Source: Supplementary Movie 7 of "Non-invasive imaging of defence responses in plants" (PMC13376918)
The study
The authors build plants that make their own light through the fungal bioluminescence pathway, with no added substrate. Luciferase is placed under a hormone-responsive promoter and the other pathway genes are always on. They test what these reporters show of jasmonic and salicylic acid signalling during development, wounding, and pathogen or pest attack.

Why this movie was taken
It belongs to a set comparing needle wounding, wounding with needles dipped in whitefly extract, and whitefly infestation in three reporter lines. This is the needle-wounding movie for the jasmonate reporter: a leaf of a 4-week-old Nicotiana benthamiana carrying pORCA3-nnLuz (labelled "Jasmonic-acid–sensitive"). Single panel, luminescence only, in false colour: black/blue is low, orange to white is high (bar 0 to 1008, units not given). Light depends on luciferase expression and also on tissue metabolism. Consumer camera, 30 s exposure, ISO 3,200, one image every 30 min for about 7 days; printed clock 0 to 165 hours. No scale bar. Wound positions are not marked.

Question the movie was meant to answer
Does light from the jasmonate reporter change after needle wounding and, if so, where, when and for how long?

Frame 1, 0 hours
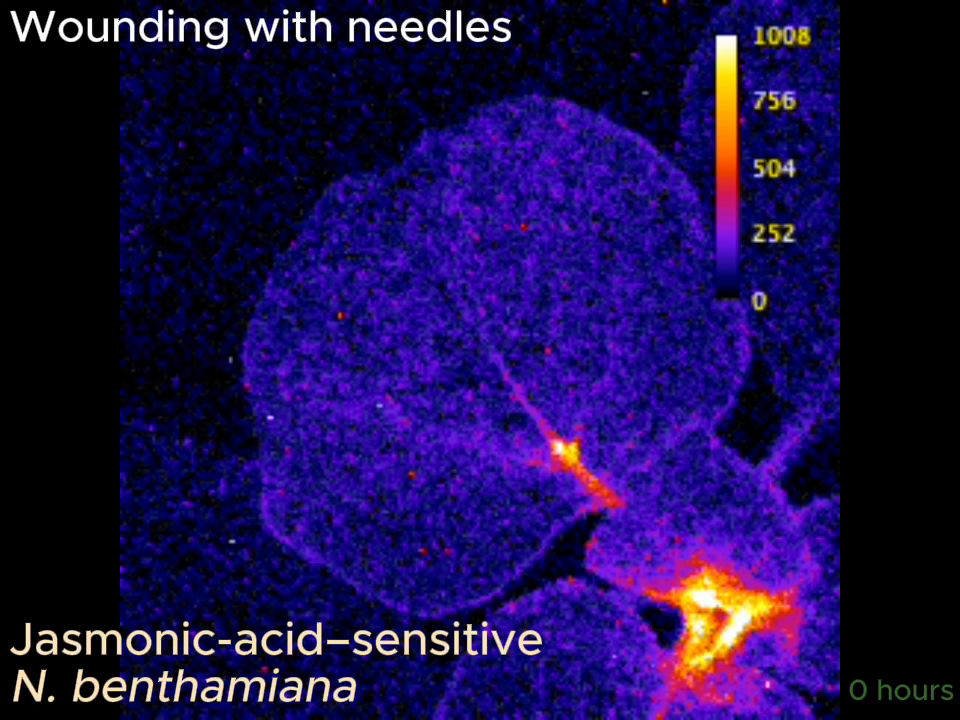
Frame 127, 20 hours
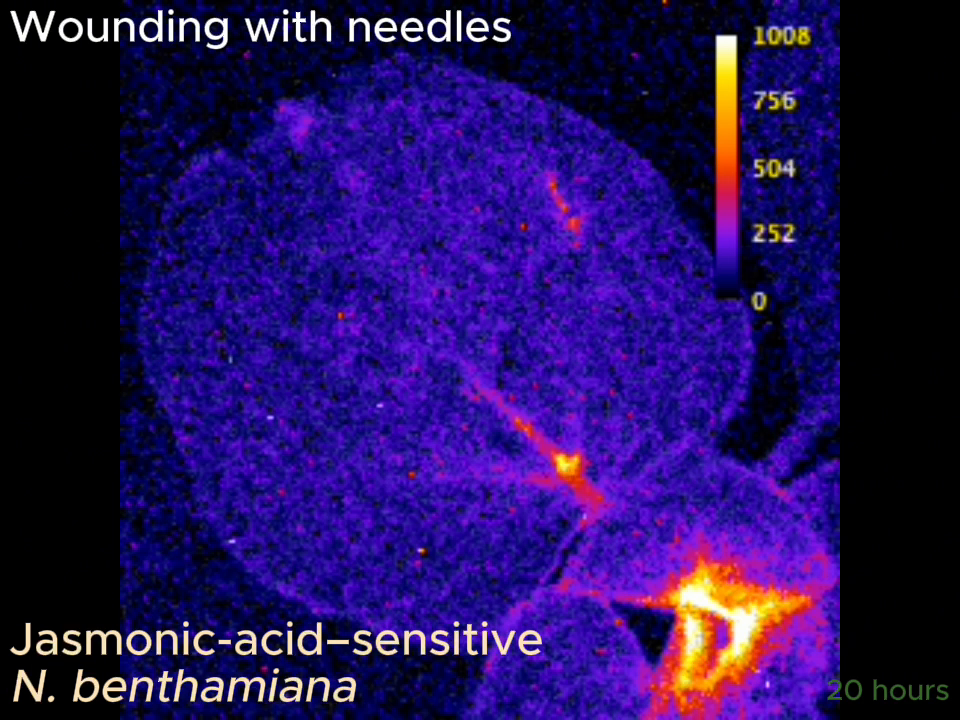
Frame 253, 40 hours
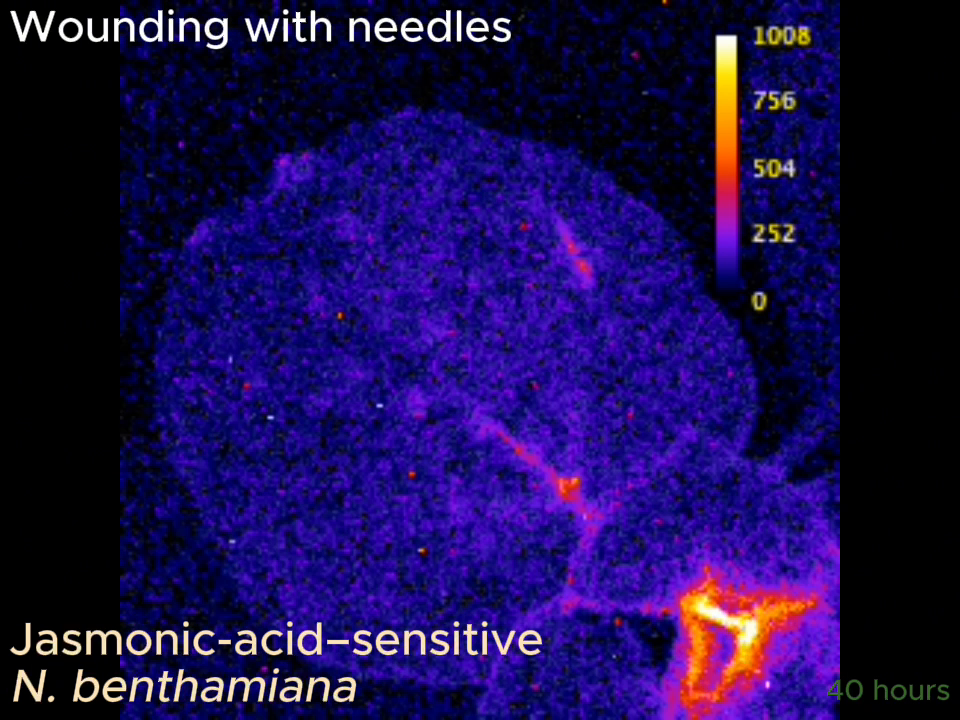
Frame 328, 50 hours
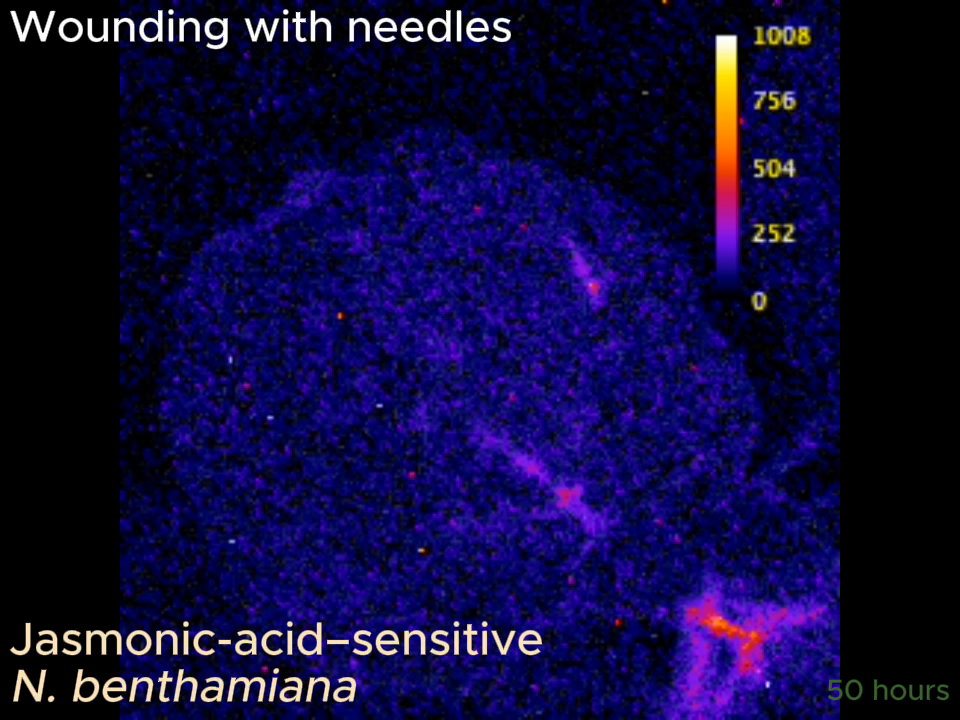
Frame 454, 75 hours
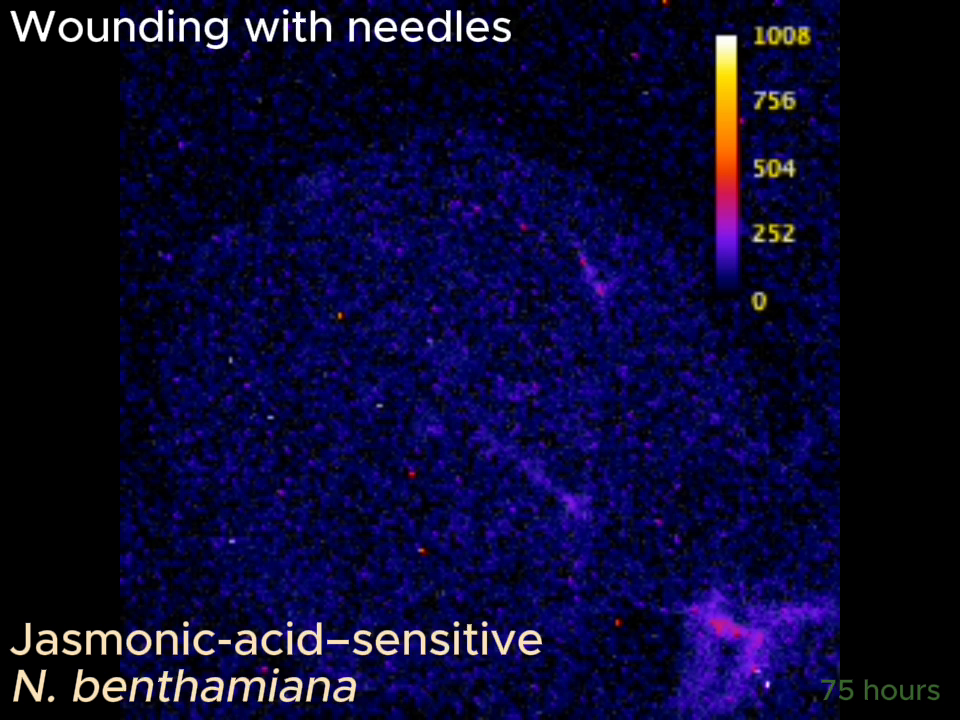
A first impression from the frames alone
Midrib glow lengthens and strengthens toward the leaf tip in the first hours, then retreats toward the base. Seen: at clock 0 the midrib glow is short and thin beyond the hot spot. By frames 29-58 (about 5-10 h at six frames per hour) it is brighter and reaches well into the distal half of the blade. By frames 87-144 it has shortened again to the basal part. The blade does not follow this course, and the short line keeps rising while the midrib retreats. The notes follow the hot spot and line but not this transient. Established: wounding can raise jasmonates and electrical or calcium signals along veins within minutes in other plants. Inference: this could be a brief vascular ORCA3 response, which would qualify the conclusion that nothing spreads along veins. It could also be a surge in luciferin supply in the vein, or a vein that faces the camera better while the leaf changes angle.

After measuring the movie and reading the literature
Pricked leaf's main vein brightens within two hours
In two of two needle-pricked leaves that glow when jasmonate signalling is on, the main vein grew more than twice as bright within hours of the start of imaging, while it did not in one whitefly-exposed leaf or in two pricked always-glowing leaves; whether the pricks caused it is untested.

The cause of this change cannot be tested with the available files: there is no unpricked leaf handled the same way, no image before the wound, and one leaf per condition. What can be tested is whether the midrib really brightens, and it does.

The leaf glows under a jasmonate-responsive promoter and was imaged every half hour; each image fills three movie frames. After turning the colours back into brightness, midrib light above the flanking blade went 449, 568, 920, 1106 over the first four images and averaged 1046 at 2-5 h. A parallel path in the blade did not rise. Blade and crown changed little; the basal hot spot rose by 13-20%. The leaf hardly moved during the rise. The first reader put it at frames 29-58; it is mostly over by about frame 10.

Counting leaves: the rise appears in 2 of 2 needle-pricked jasmonate-reporter leaves (this one, and the one pricked with whitefly extract, 98 to 472, with a near-noise start) and in 0 of 3 comparison leaves: whiteflies on the same reporter (0.81x), and two pricked always-on leaves (0.83x, 0.90x). The always-on leaves speak against a general surge of luciferin in wounded veins. One of them later dipped to about 60% while moving, a warning about single-leaf traces.

The retreat is weaker. Distal midrib light fades mainly at 17-24 h, while the base stays bright. Around 12-14 h the leaf swings, and the trace dips and partly recovers. The whitefly leaf also loses distal midrib light; the extract leaf does not retreat. I read it as fading plus leaf turning. No wave from base to tip is resolved.

The paper reports local wound light at 2-3 h and vein light 12-14 h after Pectobacterium. Supplementary Fig. 13B, the figure of this experiment, samples 0, 20 and 80 h and misses the peak; its extract row shows the midrib appearing, without comment. Against a general wound effect, its buffer-infiltration panel shows local spots but no obvious midrib brightening at 6.5 h. I did not view Supplementary Figs 12 and 14.

The nearest paper opened used a jasmonate sensor in Arabidopsis roots, where wounding acted first in the stele. In punctured Nicotiana attenuata, large veins constrained the jasmonate burst. What remains new is a leaf-midrib time course in two leaves: a fresh case of a known kind. The deciding test is pricked and unpricked leaves on the same plants, imaged from before the wound.

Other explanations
(1) Dark transfer, handling or daily rhythm, 0.2. For: no unpricked mock; wounding time before frame 1 unknown. Against: the whitefly ORCA3 leaf did not rise, but n = 1 and its start may differ. (2) Luciferin supply surge in veins, 0.17. For: light depends on metabolism, and the paper invokes phenylpropanoid activation at infiltration sites of constitutive lines. Against: 2 of 2 pricked p35S midribs flat to down over 0-5 h, though these plants use a far brighter display scale and may not be limited in the same way. (3) Viewing angle or leaf movement, 0.08 for the rise. For: it explains the 12-13.5 h dip and part of the retreat. Against: angle and area barely change in 0-1.5 h, and Movie 8 repeats the rise. (4) Noise, path bias or a soft first image, 0.05. For: Movie 8's early values are near noise and its null path drifted +63 +/- 49. Against: rise over successive images in Movie 7, null path -78 +/- 59, sharp hot spot at image 0. (5) A wave travelling to the tip, 0.1 (a variant of the main reading, not exclusive). For: Movie 8's most distal band rises later. Against: all clear bands of Movie 7 rise together.

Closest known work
Nearest outside paper: PMC4338584 (opened, passages): Jas9-VENUS in Arabidopsis roots after cotyledon wounding; a jasmonate response is seen first in the stele, at about 2 min and again from about 30 min for 90 min. Same: fast vascular jasmonate response to wounding. Differs: root, other species, degradation sensor. What is left as new: a leaf-midrib time course of a jasmonate-responsive promoter after needle pricks in N. benthamiana, in two leaves. PMC13376918 (source, opened passages): same reporter; vein light after bacteria at 12-14 h and local wound light at 2-3 h, no needle midrib course. PMC2650097 (opened passages): punctured Nicotiana attenuata leaves; midrib and large veins constrain the JA burst between blade sectors; the authors cite JA enzymes in tomato vascular bundles; midrib not imaged. PMC4931396 (abstract and passages): Arabidopsis 13-LOX genes expressed around and in veins; LOX6 needed for most rapid distal JAZ10 expression after wounding; a mechanism, not this course. PMC7164954 (abstract only, not opened): autoluminescent hormone reporters. Remembered and not tested: JAZ10 reporter staining of veins after wounding.

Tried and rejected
A narrow-core leave-one-out trace gave false dips in p35S when that leaf moved or blurred; replaced by a width-integrated trace. Even so, Movie 4's p35S midrib dips to about 60% at 6-9 h and recovers, so single-leaf changes of that size occur with movement; only its first 0-2 h are steady (1623, 1590, 1615, 1644). Contiguous length failed for dim Movie 8 (stuck at the 20 px floor). Movie 8's ratio of 4.8 rests on a near-noise first value, so I rely on the difference (+374 +/- 69, null +63 +/- 49). Null paths in p35S also drifted up (+117 +/- 73, +66 +/- 57) while the midrib fell. The leaf-edge distance was erratic and not used. Base-to-tip wave: not resolved. First straightening run returned nothing and was rerun in parts. WRKY70 was not measured.

